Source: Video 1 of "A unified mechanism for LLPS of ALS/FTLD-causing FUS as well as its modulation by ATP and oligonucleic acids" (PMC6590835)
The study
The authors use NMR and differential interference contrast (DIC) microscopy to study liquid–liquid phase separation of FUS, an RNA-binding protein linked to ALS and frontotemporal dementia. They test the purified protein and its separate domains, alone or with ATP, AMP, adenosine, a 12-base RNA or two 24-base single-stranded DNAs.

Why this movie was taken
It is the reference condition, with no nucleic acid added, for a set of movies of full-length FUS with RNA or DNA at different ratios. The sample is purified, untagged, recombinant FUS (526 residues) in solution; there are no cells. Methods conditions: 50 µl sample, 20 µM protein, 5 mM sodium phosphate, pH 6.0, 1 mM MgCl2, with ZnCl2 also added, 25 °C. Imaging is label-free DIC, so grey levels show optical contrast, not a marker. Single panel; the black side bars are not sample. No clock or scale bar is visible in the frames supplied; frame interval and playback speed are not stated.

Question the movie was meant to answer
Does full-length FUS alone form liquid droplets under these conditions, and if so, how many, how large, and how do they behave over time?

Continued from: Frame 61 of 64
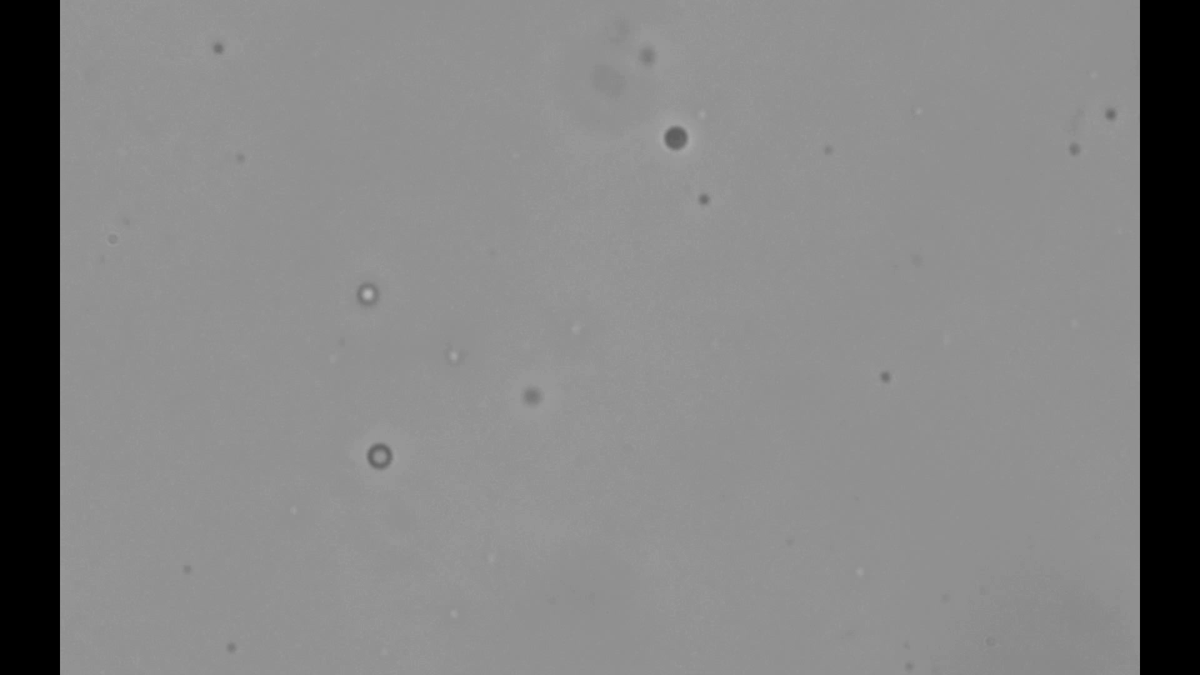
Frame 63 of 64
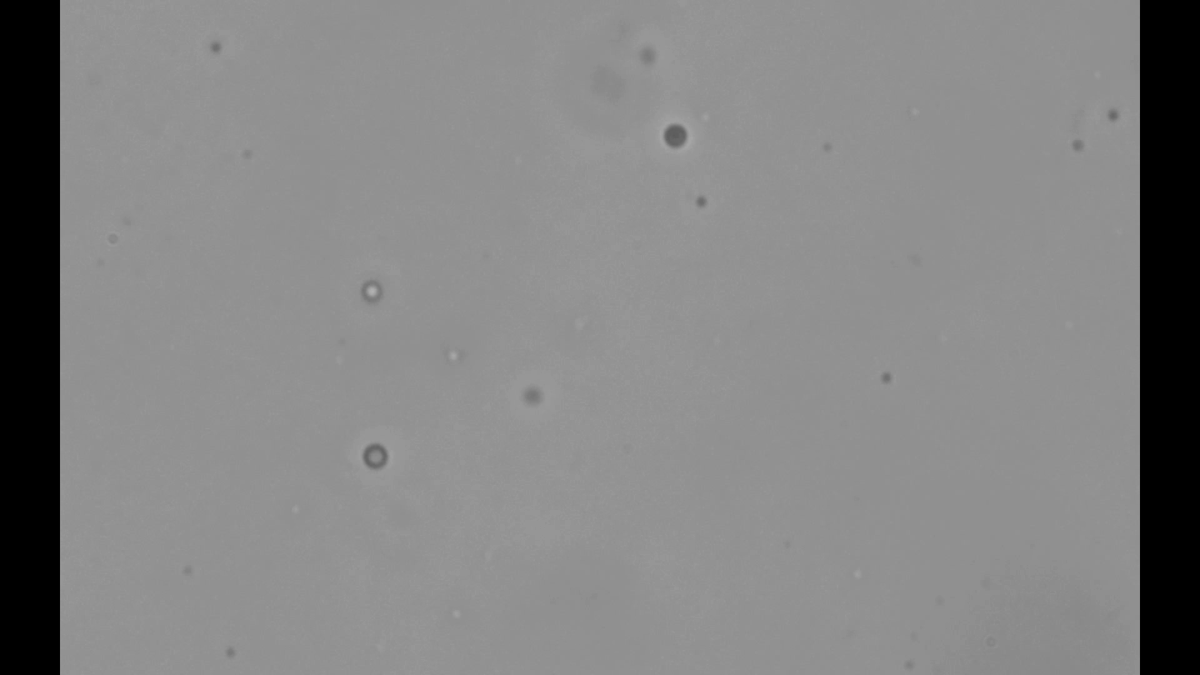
The FUS droplets are still diffusing independently, and the lower large one continues its return in depth. Its pale centre turns greyer while its outline stays round and narrows very slightly. This partial reversal fits movement through focus better than a growing cavity. The upper large droplet keeps the slightly paler look it had just gained.

The lower large droplet moves left while the bright-centred one nearby moves right, so a weak local flow on that side loses support. The right-edge pair closes slightly, within its earlier fluctuations. The lower of the two now lies close to a faint, elongated body that has stayed in the same place throughout, so that body is probably debris or an irregular FUS clump stuck to the glass; the droplet keeps its round shape beside it.

With the movie almost over, FUS alone has kept a sparse population of round, mobile droplets, with no detectable net growth, dissolution or clumping among the well-resolved ones. Roundness favours a liquid state, but none of these droplets met, so this movie does not test fusion. Nor does it show how the droplets first formed.

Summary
Purified FUS had already separated into sparse, protein-rich droplets in a dilute solution by frame 1, without nucleic acid. From other work, many weak contacts, notably between tyrosines of the prion-like domain and arginines of the RGG regions, hold such droplets together (PMC5927716), while molecules exchange with the solution (PMC11346406).

From frames 1 to 63 the droplets wandered separately, with repeated reversals and no net drift of the population, as expected of Brownian motion. Sharp small droplets had roughly three times the mean squared step of the two large dark ones, broadly as their twofold difference in width predicts. The right-edge pair swung around each other: their gap widened until about frame 21, then narrowed to about 70% of its starting width by frame 63, so chance approach remains likeliest but weak attraction is not excluded. The two large droplets stayed round. The lower one paled at its centre from about frame 33, was brightest near frames 55–57 and partly reversed by frame 63; its apparent width rose and fell in step, which points to a change of depth rather than growth. I saw no clear fusion, growth or dissolution. Most frames repeat in pairs, giving about 33 distinct images, and real times are unknown.

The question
The movie answers the question partly. Full-length FUS alone forms few, well-separated round droplets: about a dozen distinct mobile bodies at frame 1, with a similar number detected at mid-movie and at the end. Two blurred grey bodies never move and are probably stuck droplets or debris on this slide; a faint ring at the left, and another at the lower right, are dirt in the optics, since they recur in companion movies. The two largest dark droplets are slightly more than twice as wide as the sharp small ones; without a scale bar, absolute sizes cannot be given. In the authors' companion movie with RNA at 1:2, the same detection finds roughly ten times more bodies, so the sparseness here is not a failure to resolve droplets. Roundness favours a liquid, but no well-resolved droplets met, so fluidity is unproven. Label-free DIC identifies the droplets as FUS only by context, and formation preceded the movie.

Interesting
1. The lower large droplet's pale core (frames 33–63) very probably reflects that droplet's own movement in depth. The core partly reverses, a small droplet right of centre goes the other way (bright to dark), and the fixed grey bodies keep their contrast, so neither a shift of the microscope's focus nor the brightening of the field after frame 37 explains it. A dilute cavity would instead mean internal demixing. A focal series or confocal imaging of trace-labelled FUS would decide.

2. Large and small droplets coexist without visible exchange of volume. Ripening may be slow because of low surface tension, low FUS solubility or wide spacing, or the movie may be too short; my confidence in any cause is low. Timed imaging over hours, with diameters measured at matched focus, would test ripening; photobleaching would test molecular exchange.

3. The nearest things to encounters are very dim. A faint body right of centre looks elongated at frames 39 and 57, but a fainter neighbour is distinguishable before and again at frames 47–51, so overlap or passing contact is likelier than fusion. Another dim body reaches the edge of the small droplet beneath the upper large one at frames 45–47; that droplet does not measurably grow. Separately, an elongated body between the right-edge droplets stays fixed all movie and may be debris or an irregular FUS clump. Confidence is low for all three. Optical-tweezer fusion and photobleaching in fresh and aged samples would distinguish liquid from arrested material.

